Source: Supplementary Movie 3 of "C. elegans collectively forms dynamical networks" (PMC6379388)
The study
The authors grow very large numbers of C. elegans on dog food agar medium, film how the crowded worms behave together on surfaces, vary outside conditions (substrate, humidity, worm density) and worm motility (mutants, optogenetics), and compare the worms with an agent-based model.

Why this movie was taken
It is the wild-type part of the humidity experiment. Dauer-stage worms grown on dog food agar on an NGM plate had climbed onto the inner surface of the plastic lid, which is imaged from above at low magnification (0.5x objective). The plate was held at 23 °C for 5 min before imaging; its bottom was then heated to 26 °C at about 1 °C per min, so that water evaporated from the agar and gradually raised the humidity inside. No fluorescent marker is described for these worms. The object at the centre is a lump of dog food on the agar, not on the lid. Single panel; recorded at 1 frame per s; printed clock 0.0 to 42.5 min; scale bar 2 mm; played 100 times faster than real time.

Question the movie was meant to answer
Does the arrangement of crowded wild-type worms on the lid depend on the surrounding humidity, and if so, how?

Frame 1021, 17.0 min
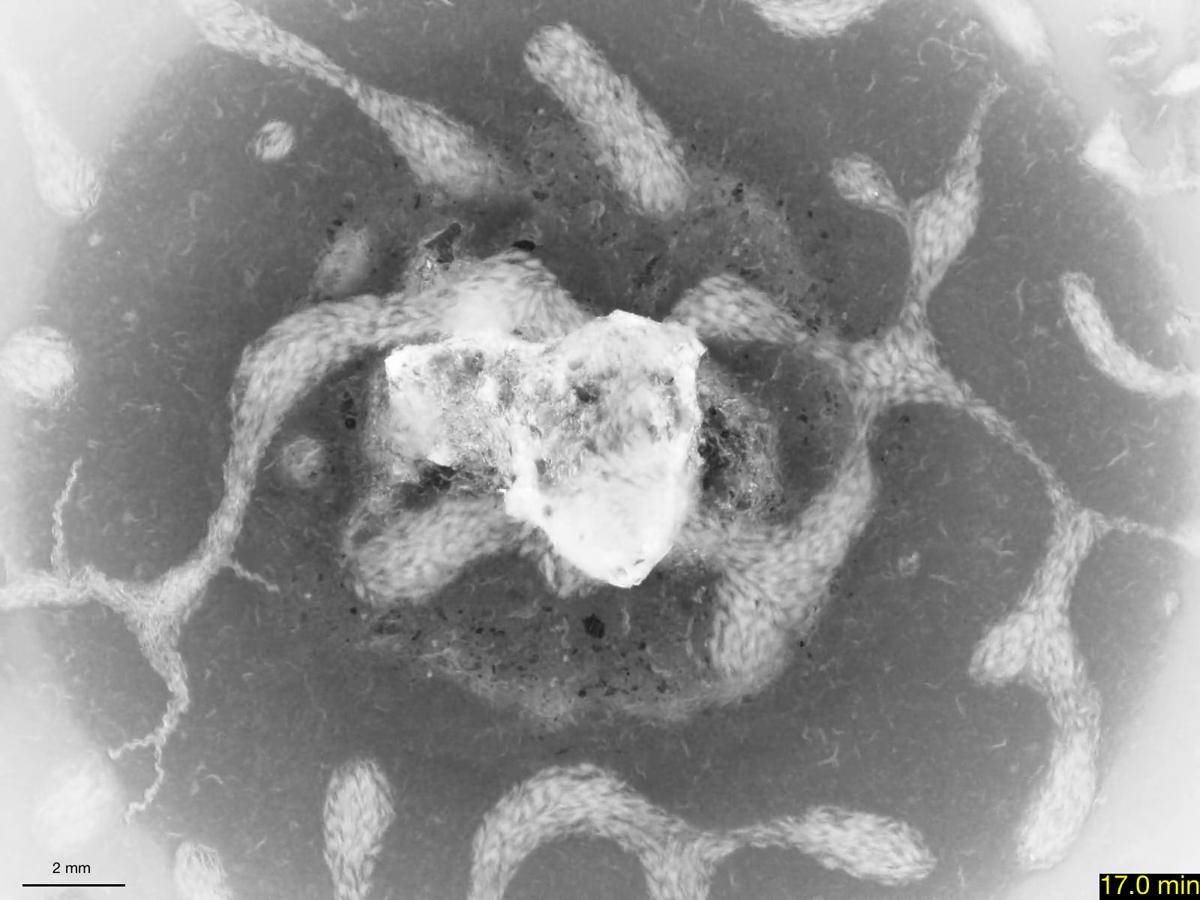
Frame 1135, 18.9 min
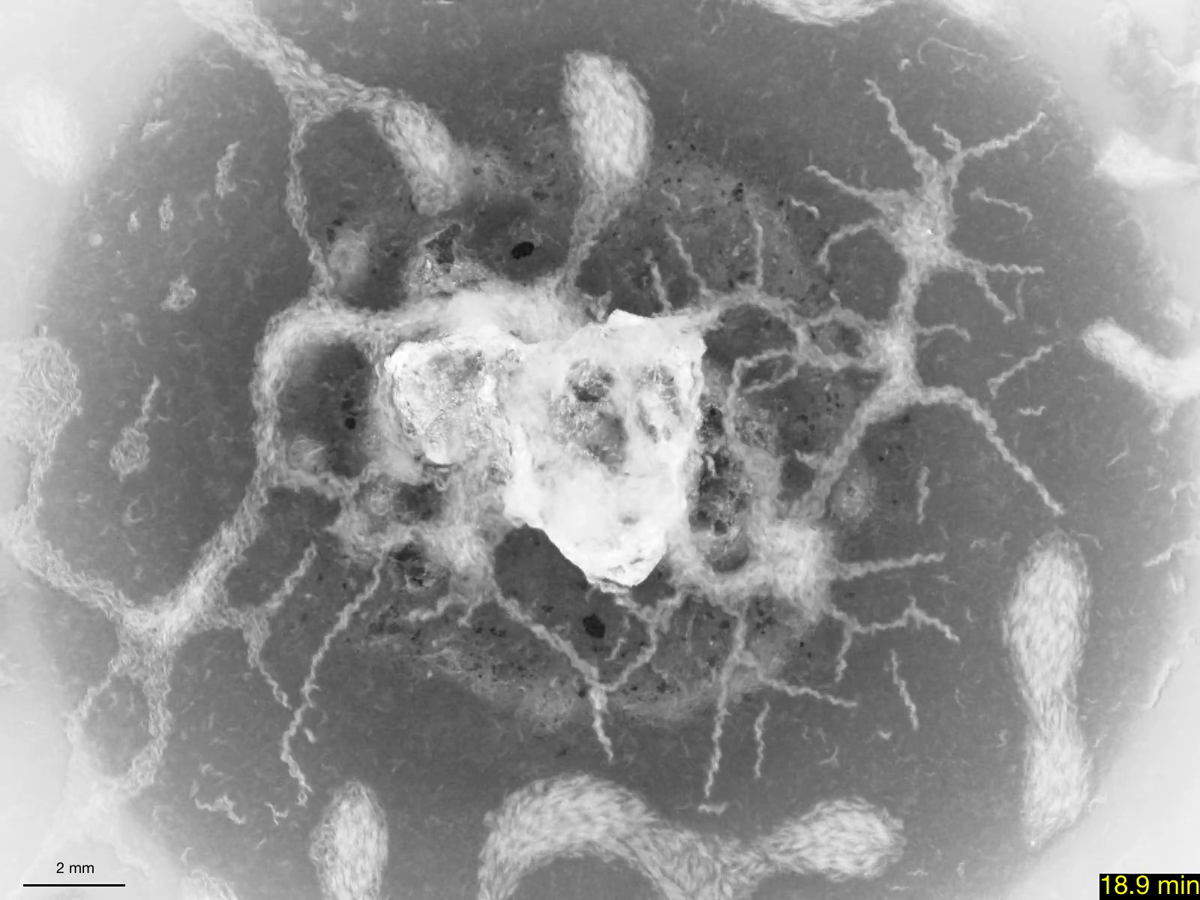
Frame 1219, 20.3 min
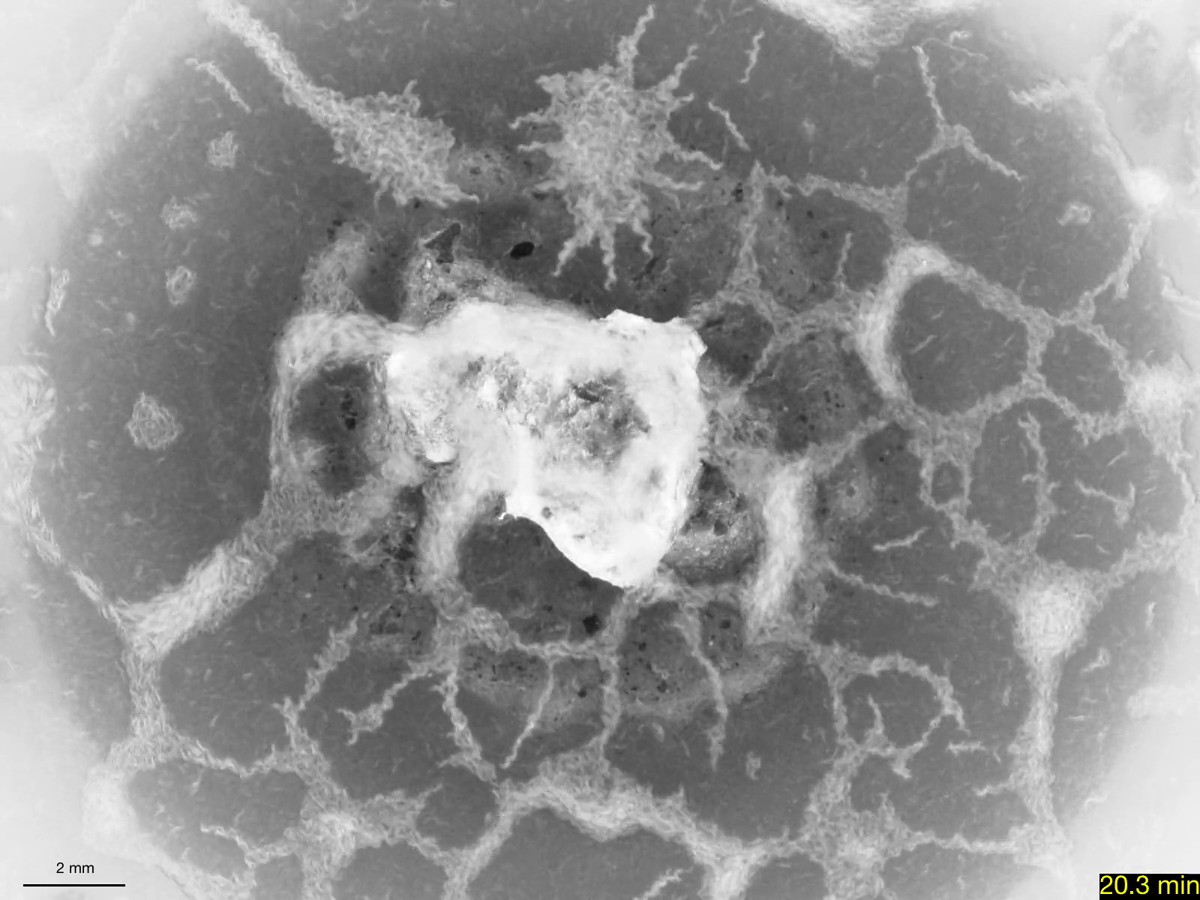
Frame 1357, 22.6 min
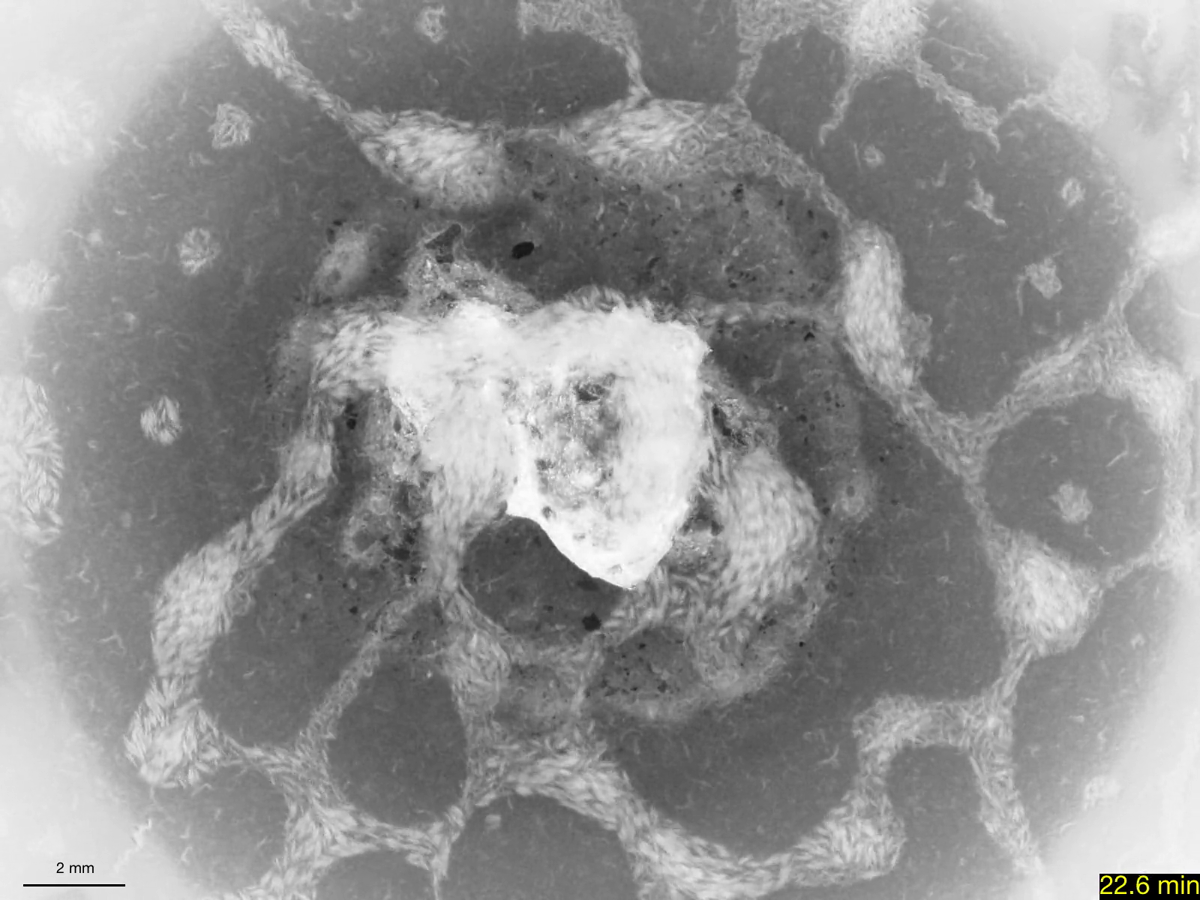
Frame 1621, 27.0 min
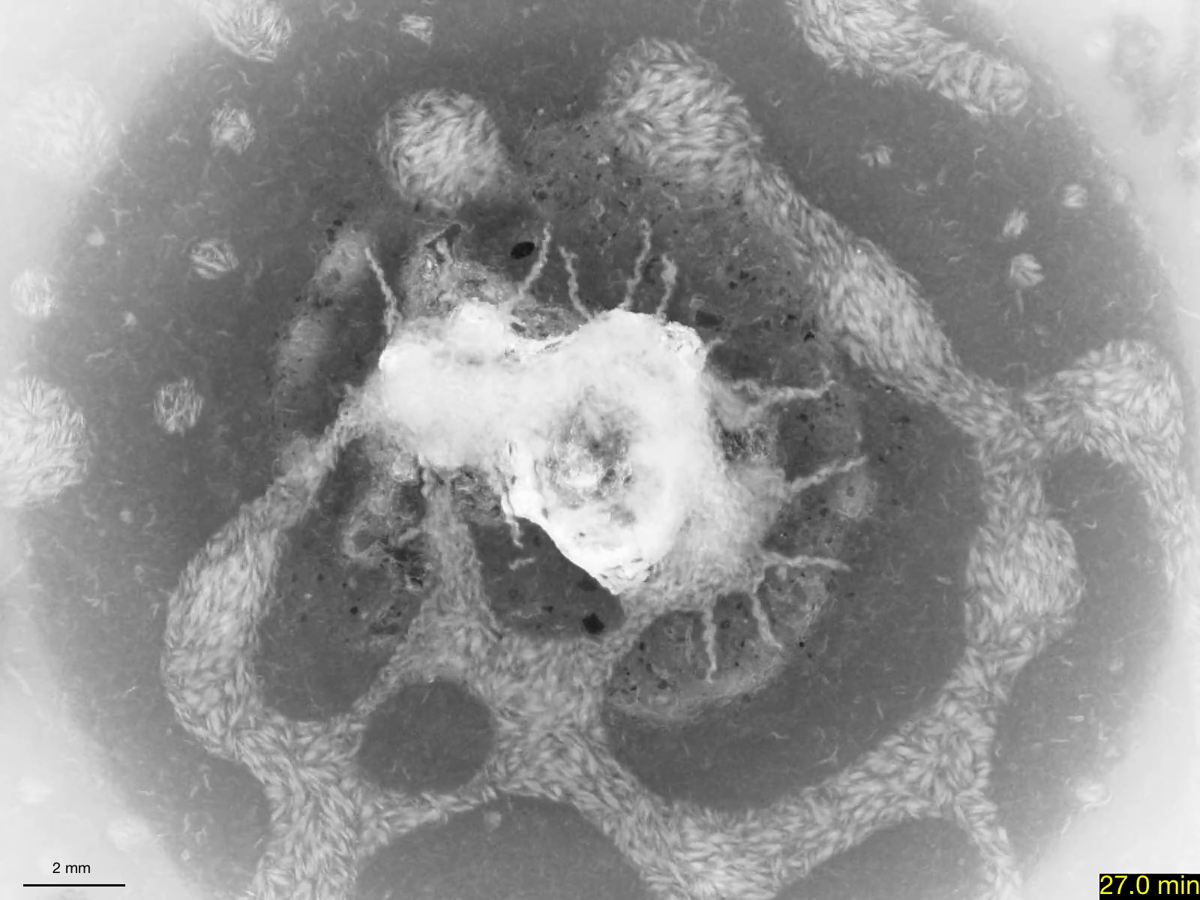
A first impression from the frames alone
The crowd acts like an excitable medium: quiet state, trigger, travelling activation, recovery. Seen: smooth compact masses switch to fine texture and branches, the switch spreads along connected bundles, and packed texture returns behind it. It happens from about 17.7, 26.6 and 32.5 min, with fronts estimated in the notes at about 0.15-0.4 mm/s. Lone masses often burst after a branch joins them, yet some touched masses wait a minute or more. Inference: local threshold, relay and recovery would make this an activity wave in a worm collective, distinct from humidity-driven coarsening. The background describes no such cycling.

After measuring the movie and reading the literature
Calm worm clusters burst in spreading episodes
On one humid plastic lid, calm clumps of C. elegans dauers burst three times into branching, agitated crowds that spread over the lid in a staggered way and then settled again; some clumps burst just after a branch touched them, but others burst with no contact seen.

What cannot be claimed comes first. Contact preceded firing in 3 of 7 masses I could judge, with 3 against and 1 unclear; a front speed could be fitted on only 2 of 6 paths; no test of threshold, refractory period or a cut bundle was possible; and the touch-mutant comparison is one plate.

As humidity rises, wild-type dauers on the lid gather into thick, calm bundles and discs. The movie was made to show this coarsening, and the paper's figure ends at 17.4 min. Soon after, part of the left arm roughens and sprouts branches, and the disturbance spreads over the lid in two to three minutes. Similar episodes begin near 26.7 and 32.6 min: 3 of 3 named episodes are there. The image does not shift at onset, so this is no knock or splice.

The spread is staggered. The bottom arch changes first where a branch has just arrived and its far disc about 20 s later, a front of about 0.34 mm/s; a second chain gives about 0.21 mm/s, from effectively two clusters of points. Isolated worms crawl at 0.087 mm/s. One disc stays packed for over a minute beside churning neighbours, is touched at frame 1731, and is agitated by 1741; both discs then re-pack. A lid-wide humidity swing does not predict that order. But a left-edge mass and one upper mass fired with no contact seen, and one disc took in a strand and waited 20 s or more.

In Movie 4 a moving strand reaches a mass that bursts about half a minute later. The mec-4 plate shows no star-burst in 40 sampled frames, but its bundles are thinner and my activity measure does not separate it from wild type. Lighting the touch neurons gives similar branching. Touch as the relay is therefore a lead, not a finding.

Quiet state, activation, staggered spread and recovery are seen. What starts an episode is unknown; heater cycling could. The nearest opened paper is the source itself, which mentions fluctuating shapes and light-driven collapse, but in the passages read no spontaneous travelling burst. The image of Supplementary Fig. 2 was not viewed. A limited open-access search found no match. The deciding tests are several matched wild-type and mec-4 plates with logged humidity, and rousing one end of a bundle by light, with and without a gap.

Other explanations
1. Global humidity or heater cycling (the active state looks like the earlier drier state). For: three broad onsets 6-9 min apart; no humidity log read. Against: firing is staggered over 2-3 min, and nearby masses stay quiet while others churn. It could supply the first trigger. Sole cause 15%.

2. Airborne or water-film signal (CO2, secreted cue, local drying). For: the left-edge mass and the upper-disc neighbour fired without visible contact (2 of 7). Against: another mass at a similar gap stayed quiet until touched; gas crosses millimetres in about a second (established knowledge). Main relay 20%, a form of local relay.

3. Loss of capillary cohesion when a drier branch joins. For: 3 of 7 contact-timed firings; cohesion comes from water tension. Against: discs roughen throughout within 5-10 s, and light on touch neurons gives a similar look. 15%, also a form of local relay.

4. Stage shock or image artefact: lump shift at most 0.15 px, no duplicate frames. Under 3%.

5. Outward migration of roused food-mass worms: branch tips move about 0.1 mm/s by eye, slower than the two measured fronts, and resident masses change in place. 8%.

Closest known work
Nearest paper opened: PMC6379388 (the source, read in passages). Same: bundles collapse into branches and re-form when touch neurons are lit; aggregate shape fluctuates at high humidity. Differs: no account found of spontaneous, staggered, recurring bursts. What is left as new: the 3 recurring episodes, progression along 2 measured paths, and contact-timed firing in 3 of 7 masses.
PMC12665682 (2025 review, opened in passages): cites Perez et al. 2025, where worm towers respond to touch and disperse. Related idea, but no wave between masses in what was read; the Perez paper itself was not opened.
PMC7202895, PMC6522220 (abstract openings only): oxygen-related clustering and swarming on food.
PMC4448869 (abstract only): fish escape waves by local relay; same class, other animal.
PMC10523214 (abstract only): worm blobs respond to stimuli.

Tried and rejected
Step-up of frame-difference energy: noisy, because texture decorrelates within 5 s even in quiet bundles; kymographs gave few usable onsets, and the mec-4 film also gave steps (25 regions at threshold 0.4, against 32 in the main film, with less foreground), so this measure does not separate the two. The mec-4 absence rests on looking at frames. A first classifier run returned nothing. The second has training accuracy 0.76, resolves 3 of 5 step regions and gives usable speeds on 2 of 6 paths. Template matching of Movie 4 to this plate: best r 0.62 at the smallest scale, inconsistent positions, control 0.99; a separate plate is likely, not proven. No early re-trigger was found, so a refractory period is untestable.

